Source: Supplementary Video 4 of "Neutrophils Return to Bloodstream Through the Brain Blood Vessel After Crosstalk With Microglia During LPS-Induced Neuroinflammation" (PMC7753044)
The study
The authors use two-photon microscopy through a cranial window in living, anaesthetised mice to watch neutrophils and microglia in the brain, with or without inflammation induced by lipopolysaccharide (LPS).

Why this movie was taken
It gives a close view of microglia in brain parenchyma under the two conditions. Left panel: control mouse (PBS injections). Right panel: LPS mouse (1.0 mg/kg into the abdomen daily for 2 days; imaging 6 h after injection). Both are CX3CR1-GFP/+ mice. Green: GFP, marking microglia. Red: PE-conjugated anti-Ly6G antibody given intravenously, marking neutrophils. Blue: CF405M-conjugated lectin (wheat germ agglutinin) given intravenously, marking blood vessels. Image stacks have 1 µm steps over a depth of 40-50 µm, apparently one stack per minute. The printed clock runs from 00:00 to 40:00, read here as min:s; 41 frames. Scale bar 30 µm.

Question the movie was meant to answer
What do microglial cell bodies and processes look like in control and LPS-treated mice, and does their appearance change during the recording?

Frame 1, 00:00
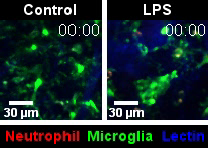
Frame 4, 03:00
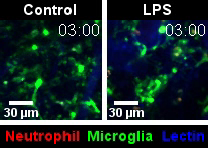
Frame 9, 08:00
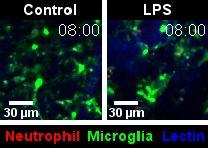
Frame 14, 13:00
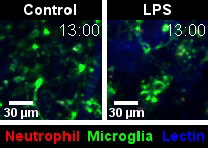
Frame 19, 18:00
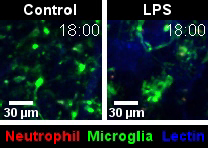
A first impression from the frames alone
Lobed, rapidly ruffling mass settles into a smooth sheet with a lasting rim. Frames: until about 18:00 the mass is a cluster of thick lobes, fingers and short-lived hollows. From about 19:00-25:00 the lobes merge into a continuous sheet. From about 30:00 a thickened rim surrounds a dim oval about 20 µm long, which lasts to the end. Established: surveying microglia usually move thin processes around a compact soma, and broad lamellae are more typical of macrophages that are spreading, ruffling or engulfing. Inference: this is a switch in protrusion mode within one recording, from lobes and cups to a lamella, in a footprint that barely moves. It could be a macrophage spreading on a surface or a cell wrapping a large unlabelled body. It could also be several cells rearranging, or slow movement through the imaged depth that exposes a different face of the cell.

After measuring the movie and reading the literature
Large brain immune cell calms into sheet
In one LPS-treated mouse, one large GFP-labelled immune-cell mass changes over 40 minutes from quickly shifting lobes to a slower, rimmed sheet, but it is a single example filmed with some focus drift.

The tests that would settle this cannot be run: depth stacks in side view, and a marker for membrane or cell type. What follows concerns one mass, 1 of 5 dense masses in the LPS field, in one animal.

For about 18 minutes the mass is a cluster of lobes, fingers and small rings that shift from minute to minute. It then fills in, and from about 30 minutes a brighter rim surrounds a dim oval. The first reader described this correctly. The oval can be followed from about 20:00 and reaches about 20 by 8 µm. The centre barely moves (1.6 µm), but the area shrinks from 1024 to 657 µm² and spreads back to 1019.

The mass slows. Similarity between images three minutes apart rises from 0.858 to 0.970, and blurring the early images further gives only 0.886. Slowing is not specific: one neighbouring mass slows nearly as much without becoming a sheet, and control windows rise slightly. Texture falls too, but blur alone reproduces that.

Focus drift is the serious rival, and it is present. A red spot pair nearly vanishes while neighbouring spots persist, and a V-shaped process fades. The paper supplies a partial test. Video 6 and Figure 3C show the same mass in another recording, with the red spot and V-shaped cell visible again. By eye it is still a sheet with a thin rim, a dim oval and one compact bright body. I infer that this recording came later with focus reset, because its opening image matches the end of Video 4 better than the start (0.85 against 0.59). Two attempts to put a number on the oval went against me: my criterion found almost no hollow in Video 6, and a brightness dip at the fixed site did not separate early from late. Drift as the main cause therefore keeps about 25%.

What is seen is a change of form and pace. Cause, mechanism and identity are untested. At about 1000 µm² the mass is far larger than the mean soma the authors plot (68 µm²). The single bright body in Video 6 favours one spread cell but does not prove it, and nothing labels a swallowed object.

The authors show both states, in Figures 2C and 3C, as activated shape and as process extension toward neutrophils. They do not describe the transition. The nearest paper I opened shows activated microglia in slices making cups over minutes and then covering motoneurons. A ruffling macrophage that settles and spreads is ordinary biology; what remains new is one in vivo example.

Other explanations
1. Mostly focus drift through a cell that is lobed on one face and sheet-like on another, about 25%. FOR: selective loss of landmarks; blur reproduces late texture. AGAINST: sheet still present in Video 6 when those landmarks are visible again; blur does not reproduce the slowing. Video 6 may cover other depths, so not excluded.
2. Several cells rearranging or merging, about 10%. FOR: about 1000 µm² against a plotted mean LPS soma of 68 µm²; a blob leaves the upper-right tip early. AGAINST: no cell boundaries, one compact bright body in Video 6. Could coexist.
3. Wrapping of a large unlabelled body as the sole cause, under 5%. FOR: dim oval about 20 × 8 µm. AGAINST: no labelled target; a nucleus, vacuole or thin sheet would look the same; the oval is only dim.
4. Bleaching or display scaling alone, under 5%. Mean brightness falls from 132 to 110, which cannot rearrange the lobes.

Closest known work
Nearest opened: PMC7250868 (passages): activated CX3CR1-GFP microglia in spinal cord slices make and withdraw phagocytic cups over minutes, then attach closely to motoneurons. Same: short-lived cups, close coverage. Differs: slices, nerve injury, labelled targets. Left as new: one in vivo example of lobes giving way to a rimmed sheet in place within 40 min.
- PMC7753044 (source, opened): same mass in both states, transition not described.
- PMC8525634 (passages): amoeboid CX3CR1-GFP microglia under injured brain surface in vivo; no such switch in the passages read.
- PMC10217139 (passages): LPS, enlarged amoeboid-like microglia compared over days; no minute-scale membrane dynamics in the passages read.
- PMC8042924, PMC8355319 (abstracts only): lamellar ruffles and macropinosome formation.
- PMC3930079 (not in the open collection): recalled as describing jellyfish-like microglia after brain injury; a lead only.

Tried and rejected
- Whole-panel phase correlation: printed text forced zero drift; replaced by windowed registration.
- Solidity and circularity: small or threshold-dependent.
- Texture as proof: failed the blur control. A, B and C fall 6-7%; D falls about 23% but is dim, poorly segmented and shows no clear lobe-to-sheet change.
- Slowing as specific to this mass: rejected, mass B slows too.
- Oval criterion on Video 6 and dip profile: gave no support. The Video 6 dip scan mostly hit the mass edge and is uninformative.
- Automatic placement of Video 6 on Video 3: failed in a check, weak in a check (best 0.45), so red landmarks were matched by eye. Scale bars of the displays do not agree exactly, so Video 6 areas are not compared.

